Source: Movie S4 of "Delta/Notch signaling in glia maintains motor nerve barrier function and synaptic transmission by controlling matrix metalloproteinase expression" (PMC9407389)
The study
The authors use cell type-specific RNAi in Drosophila larvae to ask what the ligand Delta does in subperineurial glia, a glial layer around peripheral motor nerves, and how this relates to the matrix metalloproteinase Mmp1. They examine nerve structure, barrier function, muscle contraction and synaptic transmission.

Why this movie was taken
It is one of four films comparing muscle contractions between genotypes. This larva carries one mutant copy of mmp1 and expresses Delta RNAi in subperineurial glia (mmp1+/2; moody-GAL4/UAS-Delta RNAi); its matched control expresses mCherry RNAi. The larva was dissected in low-potassium HL3 saline, which was then replaced with high-potassium HL3. Single greyscale view of the whole larval preparation; no fluorescent reporter is described. Stated capture is about 2.3 frames per second for 2 min, but the file has 373 frames, so exact timing is uncertain. No scale bar or clock.

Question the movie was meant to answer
Does the larval preparation move in high-potassium saline, and if so how fast, where and for how long?

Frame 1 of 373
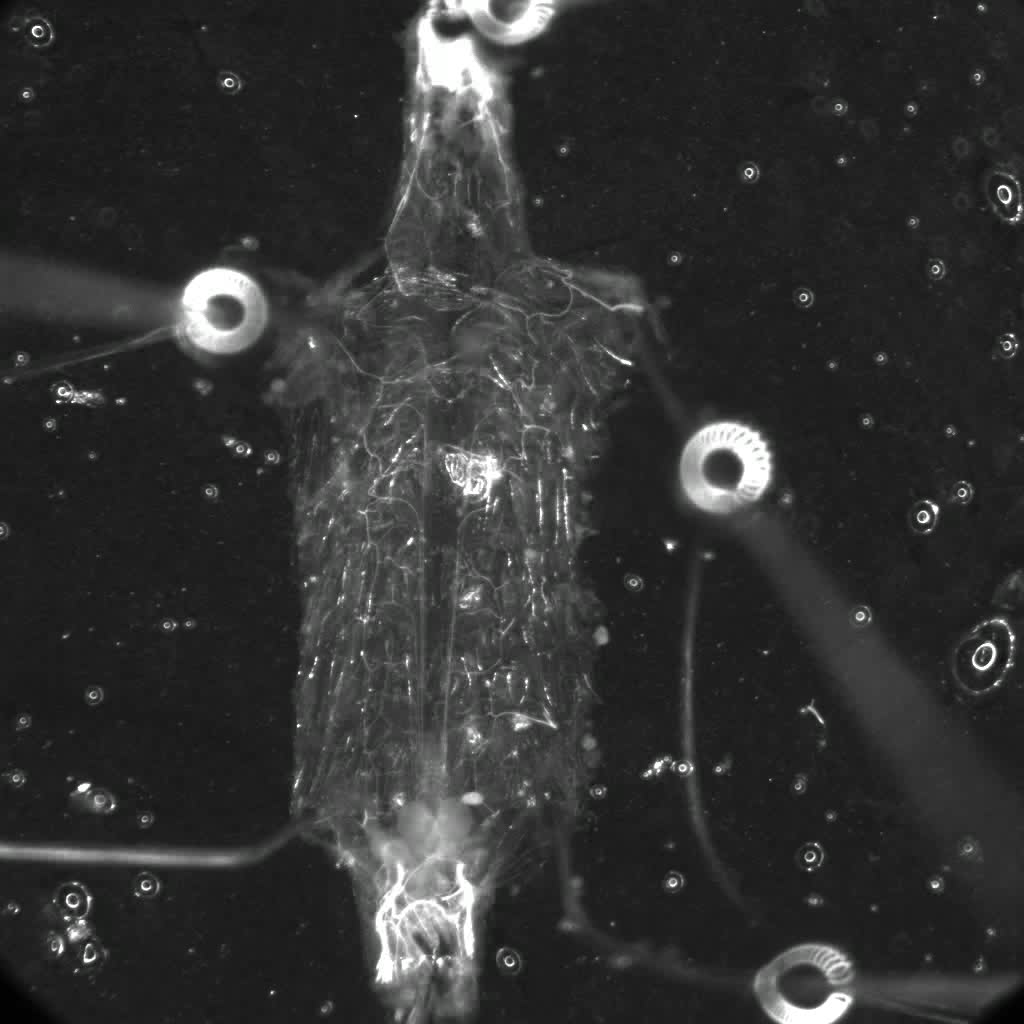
This is a Drosophila larva opened into a fillet, with its segmental body-wall muscles exposed to the bath. Two pale, rounded lobes near one end are probably the brain, which would make that the head end. Fine paired lines running from there along the midline are probably the segmental nerves heading to the posterior muscles. Scattered light provides the contrast, so air-filled tracheae shine, while nerves and muscles are faint and glia cannot be resolved.

In a larva, motor axons release glutamate onto the muscles, and central circuits order the contractions into waves along the segments. Subperineurial glia, sealed by septate junctions, normally keep bath and haemolymph potassium away from the axons. If that seal leaks, high potassium should depolarise axons, first triggering firing and then silencing them as sodium channels inactivate. Muscles lie outside this barrier, so potassium can also depolarise them directly. Here Delta is knocked down in these glia with one mmp1 copy mutated, testing whether reduced Mmp1 alters the knockdown's effect on movement.

The body wall is now held extended by pins, its longitudinal muscle bands lying fairly straight, with no obvious local shortening. One frame cannot distinguish rest from a pause between contractions, or tell whether the barrier is intact.

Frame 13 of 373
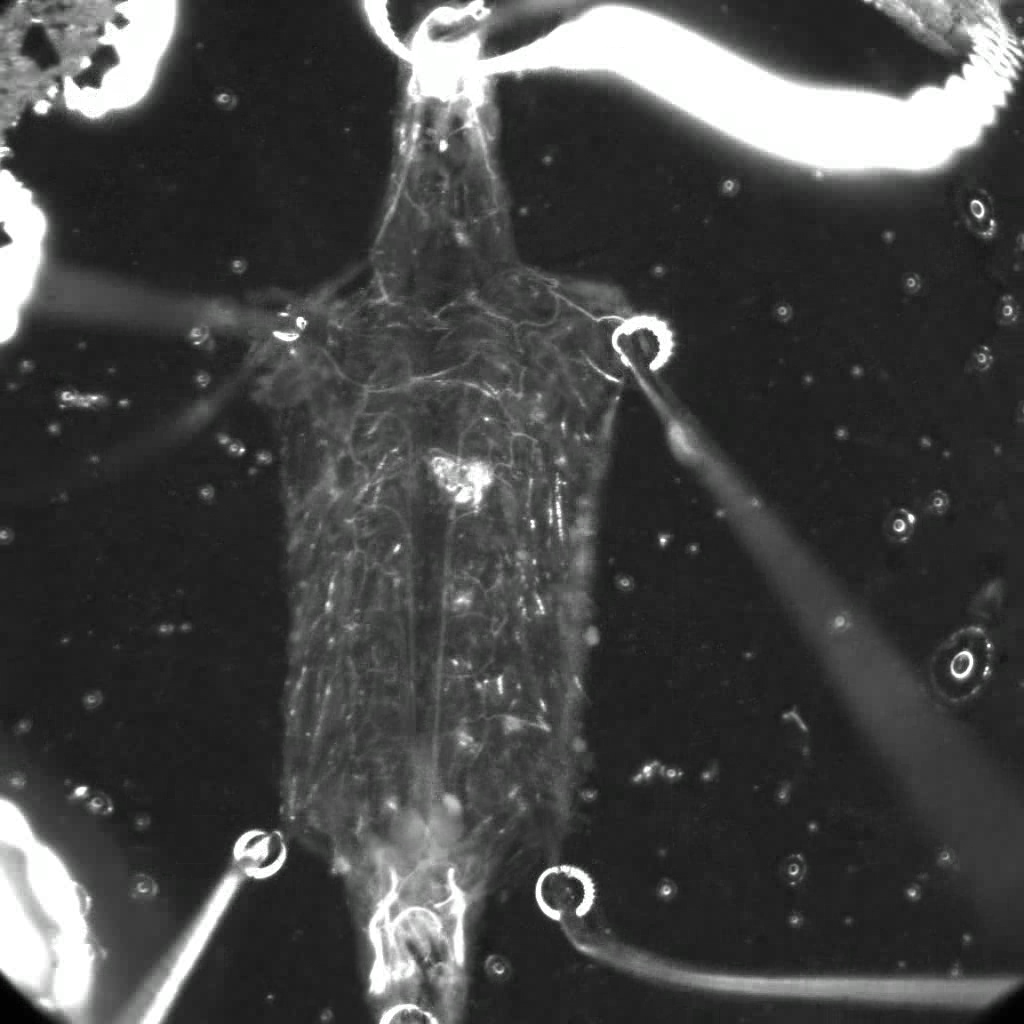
The neuromuscular system stays quiet while its bath is drawn away, so this is probably the baseline before potassium rises. For the first several frames no segment shortens. The saline level then falls quickly, as the light rings where the fluid meets the pins move in toward the tissue and bright fluid edges close around the fillet. This fits removal of the low-potassium HL3 before the high-potassium exchange.

In low potassium, axons and muscle fibres should keep a steep outward potassium gradient and a negative resting potential, so stillness is expected whether or not the glial seal is intact. The brain still appears connected to the nerves, so waves could occur, but none runs along the body wall in this short stretch.

The whole body wall shifts slightly and the anterior-to-posterior length barely changes. The small splaying of one side probably comes from fluid drag, surface tension or changed refraction, since no muscle band bunches up.

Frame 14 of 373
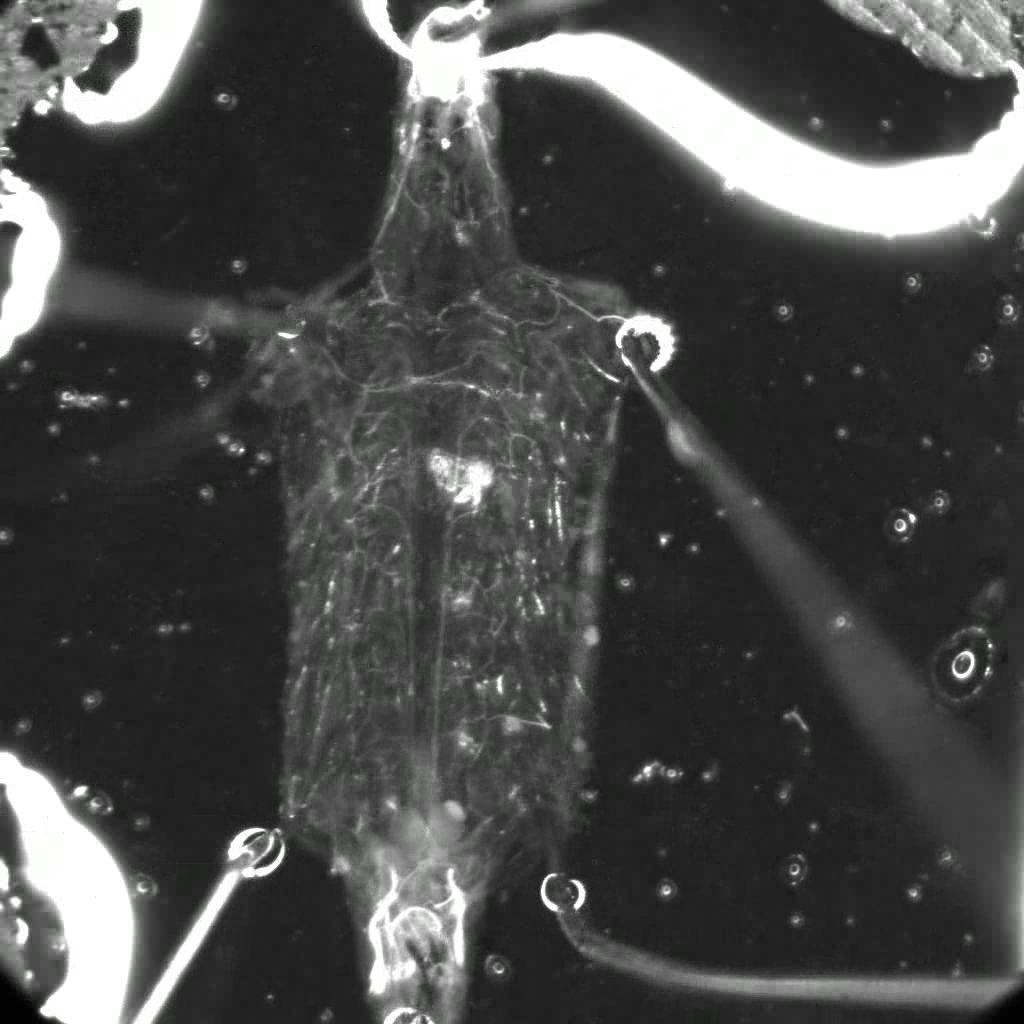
The neuromuscular system stays at rest while the last of the low-potassium saline is withdrawn. The muscle bands keep their length, and the brain lobes, midline nerves and tracheae hold their positions relative to one another, so no segment twitches and no wave starts. Only the fluid margin moves, closing in further toward the head and flanks.

The thin film still covering the tissue is probably the old saline, so axons and muscle fibres should not yet have been depolarised by potassium. Falling fluid could pull on the body wall and excite its stretch-sensitive neurons, but no reflex contraction is visible here. One frame step is too short to say that the circuit is unresponsive. This stillness therefore says nothing yet about whether the glial barrier leaks, or whether losing one mmp1 copy changes the effect of Delta knockdown. That test begins only once high-potassium saline reaches the nerves.

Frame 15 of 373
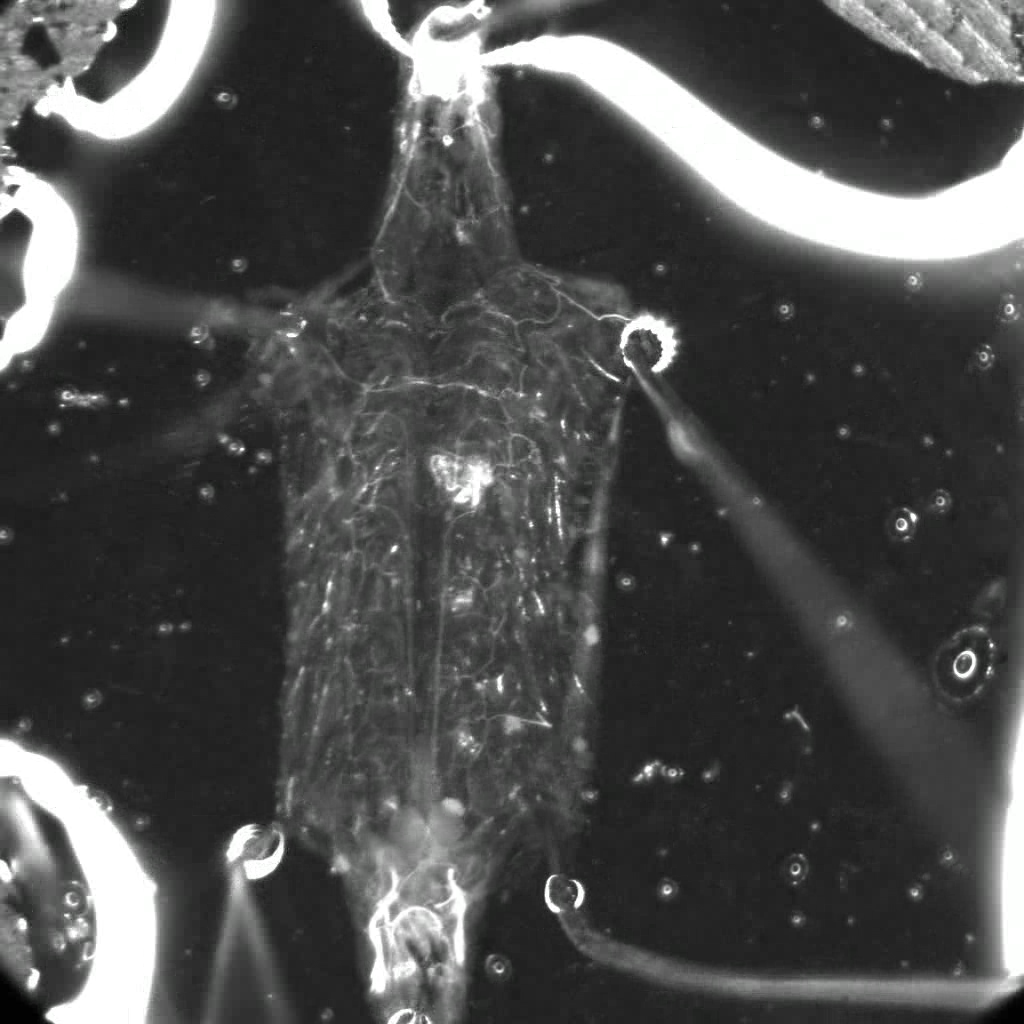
The neuromuscular system remains quiet as more of the old saline drains away. The muscle bands neither shorten nor bunch, and the brain lobes, midline nerves and paired tracheae keep their spacing. The fluid margin moves further inward beside the tail end and near the head, while the fillet moves by no more than a slight overall shift. That passive pattern points to withdrawal of the bath, not to muscle force.

The cells probably still sit in a film of low-potassium HL3, so axons and muscle fibres should remain polarised. The lack of a twitch shows that this further step of fluid withdrawal triggers no visible reflex, although slow or very small contractions could escape a single interval. It does not yet separate an intact glial seal from a leaky one, because no potassium challenge is evident.

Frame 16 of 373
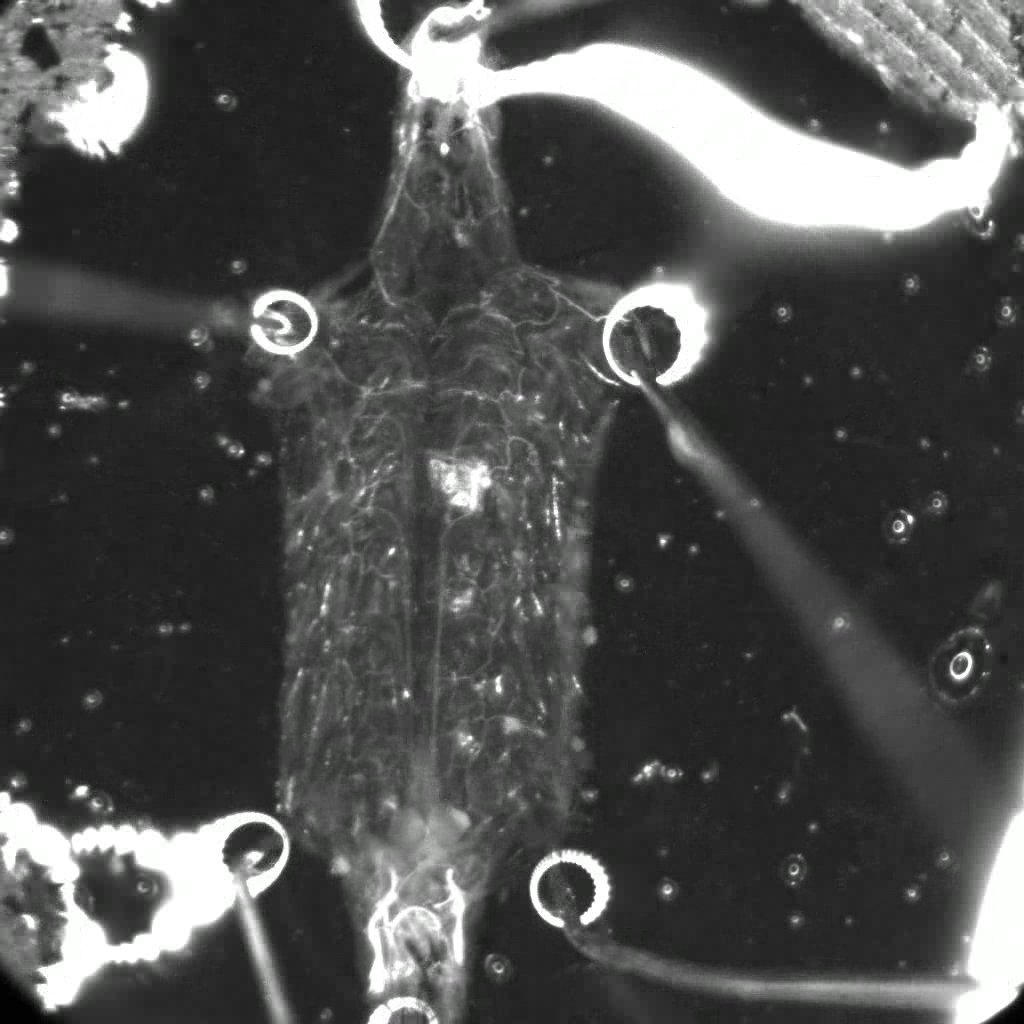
The larva still shows no active contraction while its fluid margins change shape around it. The menisci around the pins widen, and the margin beside the head-end pin breaks into a ragged rim clinging to that pin. Other margins, beside the tail end and along the opposite flank, pull back outward. A smooth advancing front would fit refilling better, so this is probably the remaining low-potassium saline redistributing as it is withdrawn. The frames cannot show which ions it contains.

The free edge of one flank, just in front of its posterior pin, draws in slightly and becomes concave. The muscle bands beside it do not bunch, and the brain lobes, midline nerves and tail keep their spacing. The flank is therefore probably relaxing as surface tension changes, although a weak local contraction cannot be excluded.

Axons and muscle fibres should still be polarised in the old film. One quiet interval therefore says nothing yet about barrier function.

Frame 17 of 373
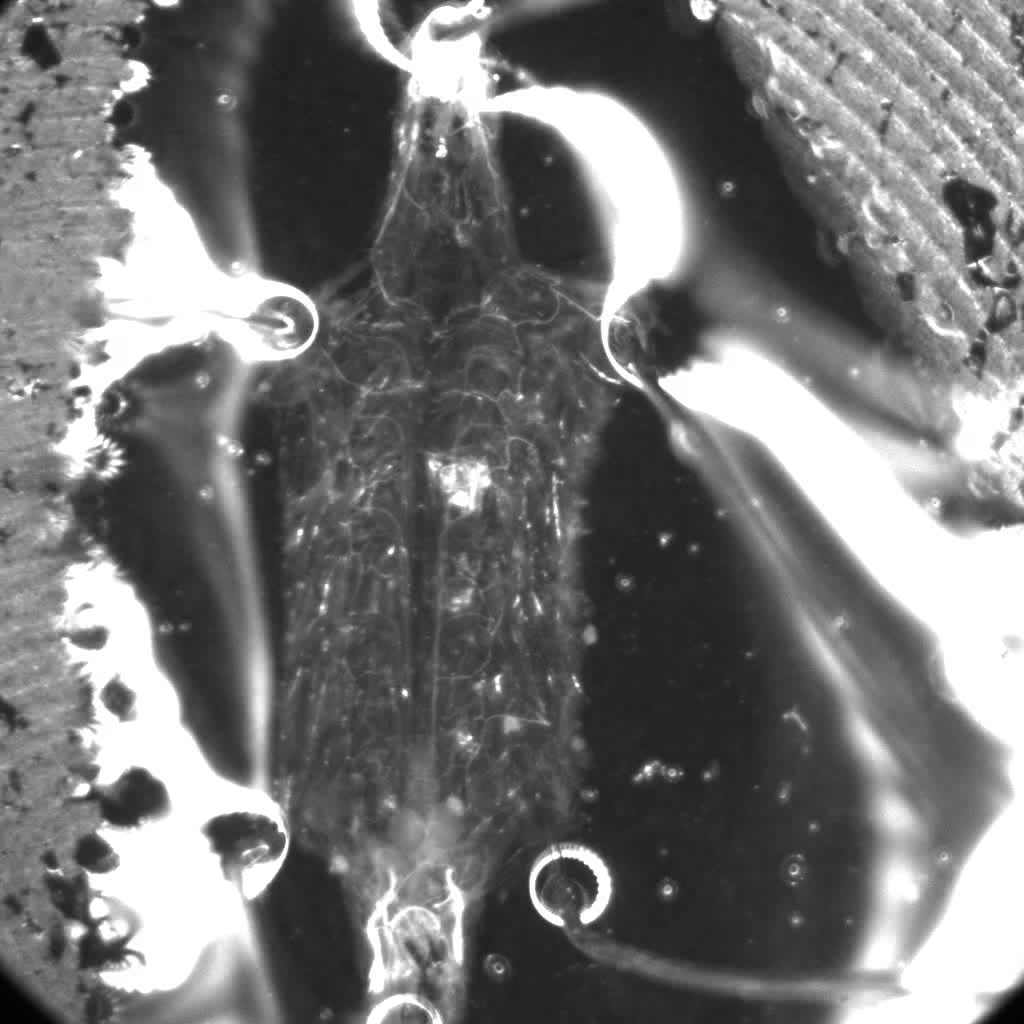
The neuromuscular system still makes no visible contraction, even as most of the remaining saline is pulled from around it. The dish floor beyond both flanks is now exposed and the menisci collapse onto the pins, leaving the fillet in a narrow film. The margins that moved outward one frame earlier were therefore fluid redistributing during withdrawal, and the high-potassium exchange has not visibly begun.

The brain lobes, midline nerves, tracheae and segmental muscle bands keep their spacing, and neither flank shortens. Even this much larger fluid movement triggers no visible reflex from the body wall's stretch-sensitive neurons, though the pins may limit how much they are stretched.

The retained film is probably still low-potassium HL3, keeping axons and muscle fibres polarised. With so little left to dilute the new saline, potassium should rise steeply at the muscles and outer nerve surface once it arrives. Barrier function remains untested.

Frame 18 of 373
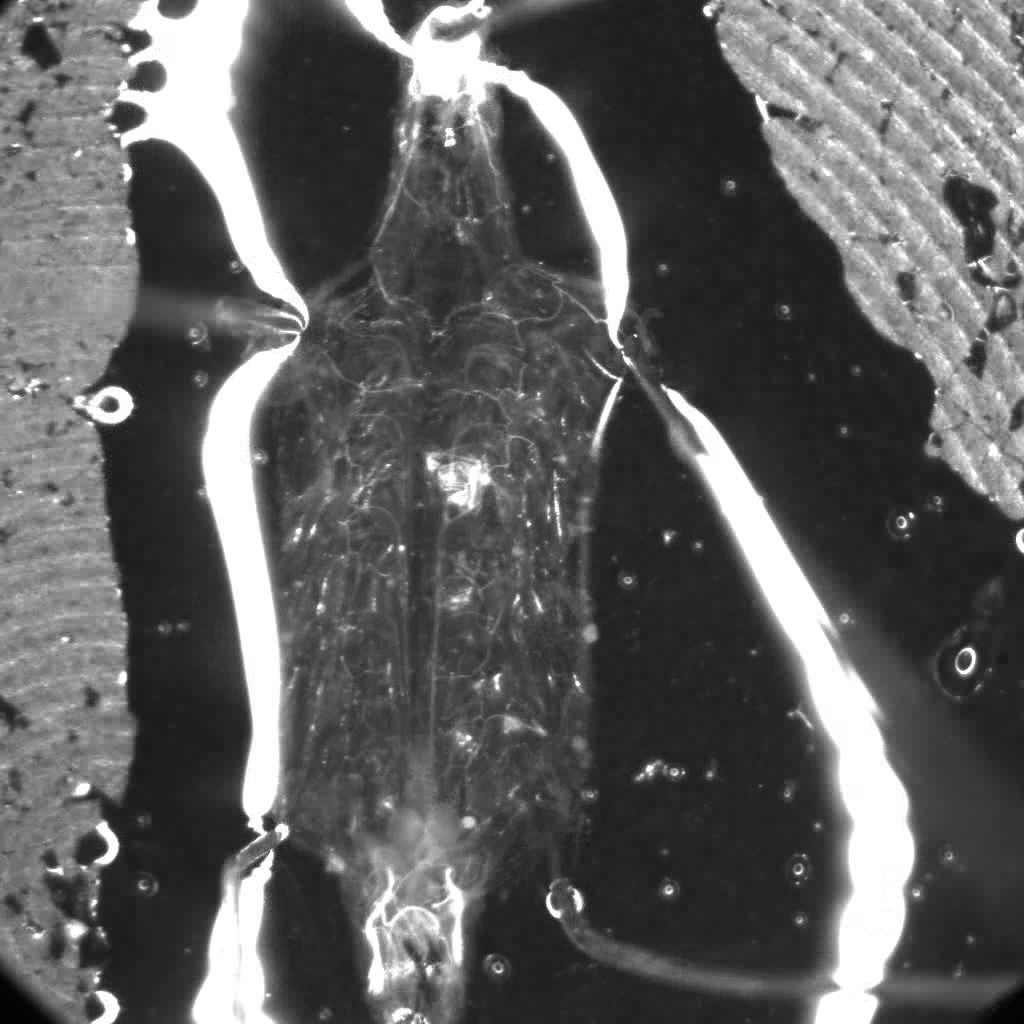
The larval muscles still do not contract as the low-potassium bath drains to a film held against the fillet and its pins. The fluid margins, broad and irregular one frame ago, now run as narrow menisci from pin to pin, one of them close along a flank. The opposite flank straightens and spreads very slightly outward, the opposite of what shortening muscle would do, so the thinning film is probably flattening it. The brain lobes, midline nerves and tracheae keep their spacing; the lobes look crisper probably because less fluid lies above them.

The muscle fibres and axons therefore probably remain polarised in residual low-potassium saline. This brief surface-tension load evokes no visible reflex, but the pins and the short interval limit what that says about the sensory circuit. No refilling is visible yet, so the glial barrier remains unchallenged.

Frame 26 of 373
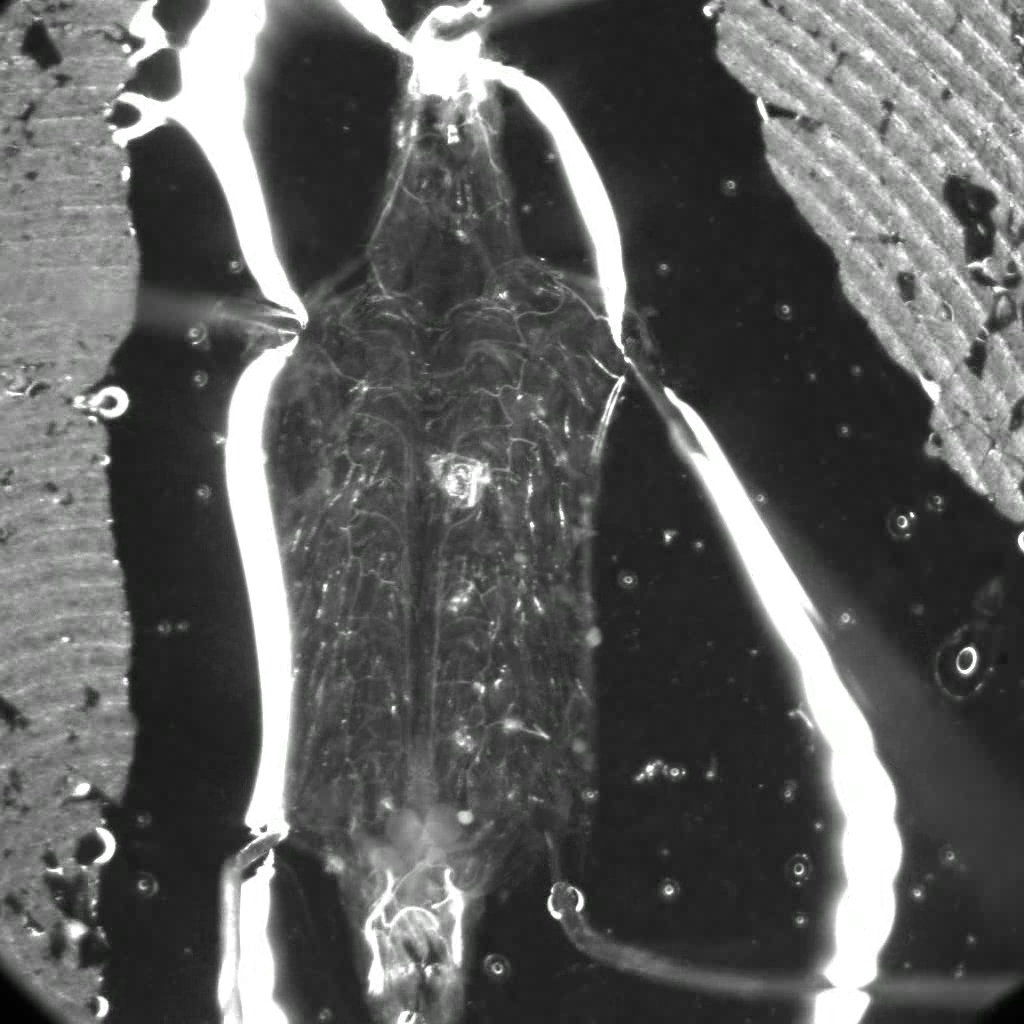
The neuromuscular system still shows no active contraction over what is probably a few seconds, long enough to make a brief twitch or the start of a segmental wave less likely to have been missed. The brain lobes and pinned ends keep their positions, and no muscle band shortens and relaxes in sequence along the body.

The body wall is instead settling passively as its remaining fluid film thins. The meniscus along one flank creeps steadily inward, and that flank's edge follows it slightly. The mid-body wall drifts toward the head while the tail-most wall drifts the other way, each by roughly half a percent of the preparation's length. Fine tracheal branches and muscle striping become clearer, probably because less saline covers them. A very weak change in muscle tone could cause the drift, but its smooth course, without reversal, fits surface tension better.

No refilling is visible, so muscle fibres and axons probably remain polarised in residual low-potassium HL3. The quiet baseline is now longer, but the glial barrier is still untested.

